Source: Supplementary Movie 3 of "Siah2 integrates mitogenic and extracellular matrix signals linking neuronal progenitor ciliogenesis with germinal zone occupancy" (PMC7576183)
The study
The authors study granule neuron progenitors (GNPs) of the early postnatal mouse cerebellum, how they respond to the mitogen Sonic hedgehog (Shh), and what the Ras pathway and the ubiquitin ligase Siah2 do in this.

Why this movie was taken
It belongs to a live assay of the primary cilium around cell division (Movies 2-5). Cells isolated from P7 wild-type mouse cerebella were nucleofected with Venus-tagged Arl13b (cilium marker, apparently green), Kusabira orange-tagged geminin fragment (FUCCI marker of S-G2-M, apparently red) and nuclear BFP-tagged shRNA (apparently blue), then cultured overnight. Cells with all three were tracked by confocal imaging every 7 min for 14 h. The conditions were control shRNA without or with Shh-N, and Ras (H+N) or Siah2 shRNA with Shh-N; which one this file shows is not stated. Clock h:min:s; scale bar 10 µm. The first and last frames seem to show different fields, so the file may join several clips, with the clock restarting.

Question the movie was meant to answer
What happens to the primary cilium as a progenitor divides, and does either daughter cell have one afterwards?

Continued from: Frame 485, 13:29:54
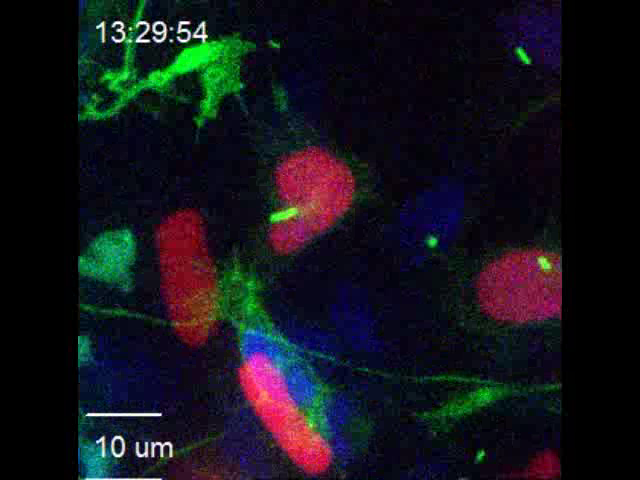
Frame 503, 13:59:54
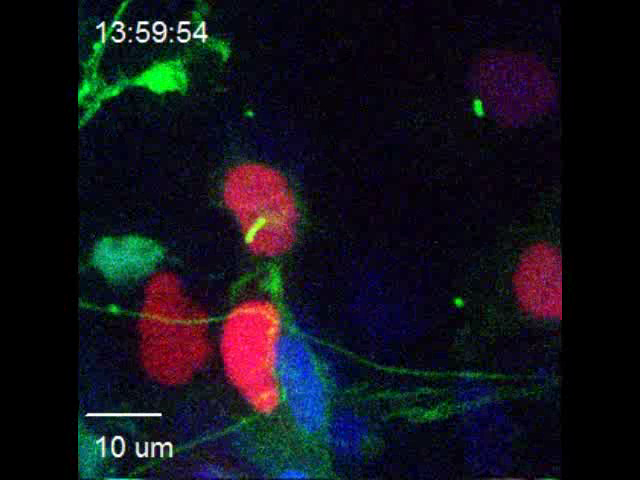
The sister, the daughter whose cilium appeared second, still has it nearly 12 hours after the furrow closed and remains in S or G2. Her Arl13b rod stays about 3.5–4 µm long, swinging and bending slightly, while geminin remains sharply nuclear. The deep nuclear fold opens by 13:39:55, leaving a shallower dent at the cilium as the nucleus moves about 7 µm toward the process bundle. The folding is thus reversible and does not by itself signal mitosis.

The first daughter's rod is again about 3.7 µm at 13:34:54, favouring tilt over early resorption, then passes out of the field by 13:44:55. Part of her nucleus stays in view with geminin, so she is still in S or G2 but her cilium can no longer be judged. Another progenitor moves in with a weakly geminin-positive nucleus and a rod of about 2 µm, fitting ciliated early S phase.

The brightest geminin nucleus reverses direction after 13:39:55 and slides back beside the geminin-negative cell. It becomes a crescent against that cell's nucleus, with a thin process bowed over its end, probably as migration squeezes them together. The travelling Arl13b spot has still not lengthened.

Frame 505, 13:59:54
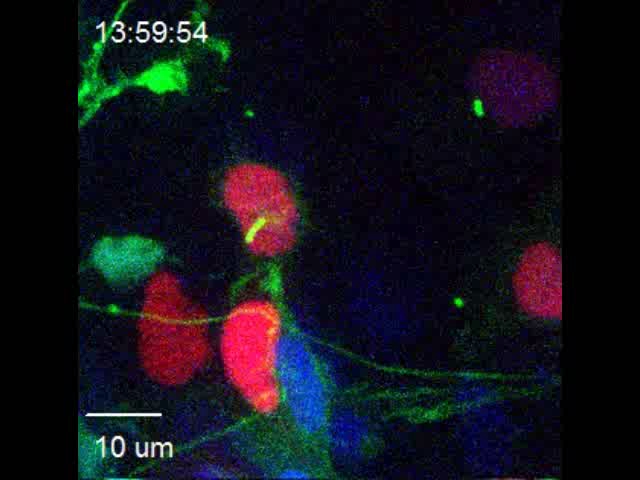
No biological time passes here: the clock stays at 13:59:54 and every cell holds its position, so the recording has ended with its last time point repeated. The sister is therefore last seen in S or G2, with geminin still confined to her nucleus and her Arl13b rod about 3.5–4 µm long. Whether she later loses that cilium at her own mitosis remains unseen, and the first daughter's cilium is already out of view.

The clock never restarted, so the different-looking end field reflects hours of migration and division rather than joined clips. Across the movie, four ciliated progenitors lost their Arl13b rods around nuclear envelope breakdown, and in three of them a small spot persisted through mitosis. Only one division gave daughters that could be followed for hours: both rebuilt cilia in G1, one before the other, and kept them into S phase, which the same daughter entered first. Continued cycling fits active Shh signalling, but these frames alone cannot identify the condition or show what the shRNA does.

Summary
Granule neuron progenitors sense Shh through the primary cilium, which grows from the mother centriole, so cilium and mitosis share the centrosome. The tracked progenitor kept an Arl13b rod of 3–5 µm through S/G2 until 01:39:54. By 01:44:54 geminin had spread through the cell, marking envelope breakdown, and the rod had collapsed to a spot. APC/C probably then cleared geminin, and the furrow separated two daughters by 02:09:54. One carried an Arl13b spot from 02:19:54, which grew into a sustained rod by 03:44:54. Her sister gained a spot by 03:24:54 and a rod by 03:59:54. Geminin returned from about 06:20 in the first daughter and 06:50 in her sister, with both ciliated, indicating S-phase entry. The sister stayed ciliated to 13:59:54; the first daughter's cilium left the field after 13:39:55. Three other ciliated progenitors lost their rods at mitosis, at about 06:24:54, 08:49:54 and 11:14:53. Meanwhile, nuclei migrated along neighbouring processes, and growth cones repeatedly spread and collapsed.

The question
The movie answers much of the question. All four ciliated progenitors seen dividing kept a rod through S/G2 and lost it around envelope breakdown; in two a rod was still present when geminin first leaked out (08:44:54, 11:09:54) and was a spot 5 minutes later. The tracked cell lost over 3 µm within 5 minutes, far faster than the gradual resorption of about 0.02 µm/min measured in kidney cells, where rapid shedding predominates (PMC6699714); shedding or internalisation therefore fits better, but is not resolved. In three cells an Arl13b spot persisted through mitosis, whereas electron microscopy of P7 cerebellum found no ciliary remnant on mitotic centrioles (PMC11320830), so what the spot contains is open. Both followed daughters rebuilt cilia in G1, the spots appearing about an hour apart, and kept them across G1/S. Only one pair could be followed for hours, and the sister's early spot lay among crowded cells. In two companion movies of the assay (2 and 4), daughters born around two hours showed no lasting rod or returning geminin by 09:55, so reciliation and re-entry are not automatic. Because the conditions are unstated, I cannot attribute the difference to Shh or an shRNA.

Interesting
First, nuclei fold around the cilium base. The mother was notched at 00:00:00 and 01:39:54, another progenitor before its mitosis at 06:24:54, and the sister folded deeply and then reopened by 13:39:55. Centrosomal microtubule motors may indent the envelope. I am confident of the association, not the cause; co-imaging centrosome and lamina while inhibiting dynein would test it.

Second, the daughter with the early Arl13b spot migrated away first, with the spot leading her nucleus, while her sister stayed put (02:44:54 to 03:04:54). Inheriting the older centriole could bias both ciliation and motility. This is one pair, so confidence is low. Centriole-age labelling in many pairs, with cilium-blocking controls, would test it.

Third, the daughter that ciliated first also regained geminin first, by about half an hour, though the levels matched by 08:20. An earlier cilium might give earlier Shh signalling and a shorter G1, or both leads might follow from centriole inheritance or chance. The order is clear in this pair, the link is not; compare ciliation and geminin onset in many sister pairs while delaying ciliation or inhibiting Smoothened.

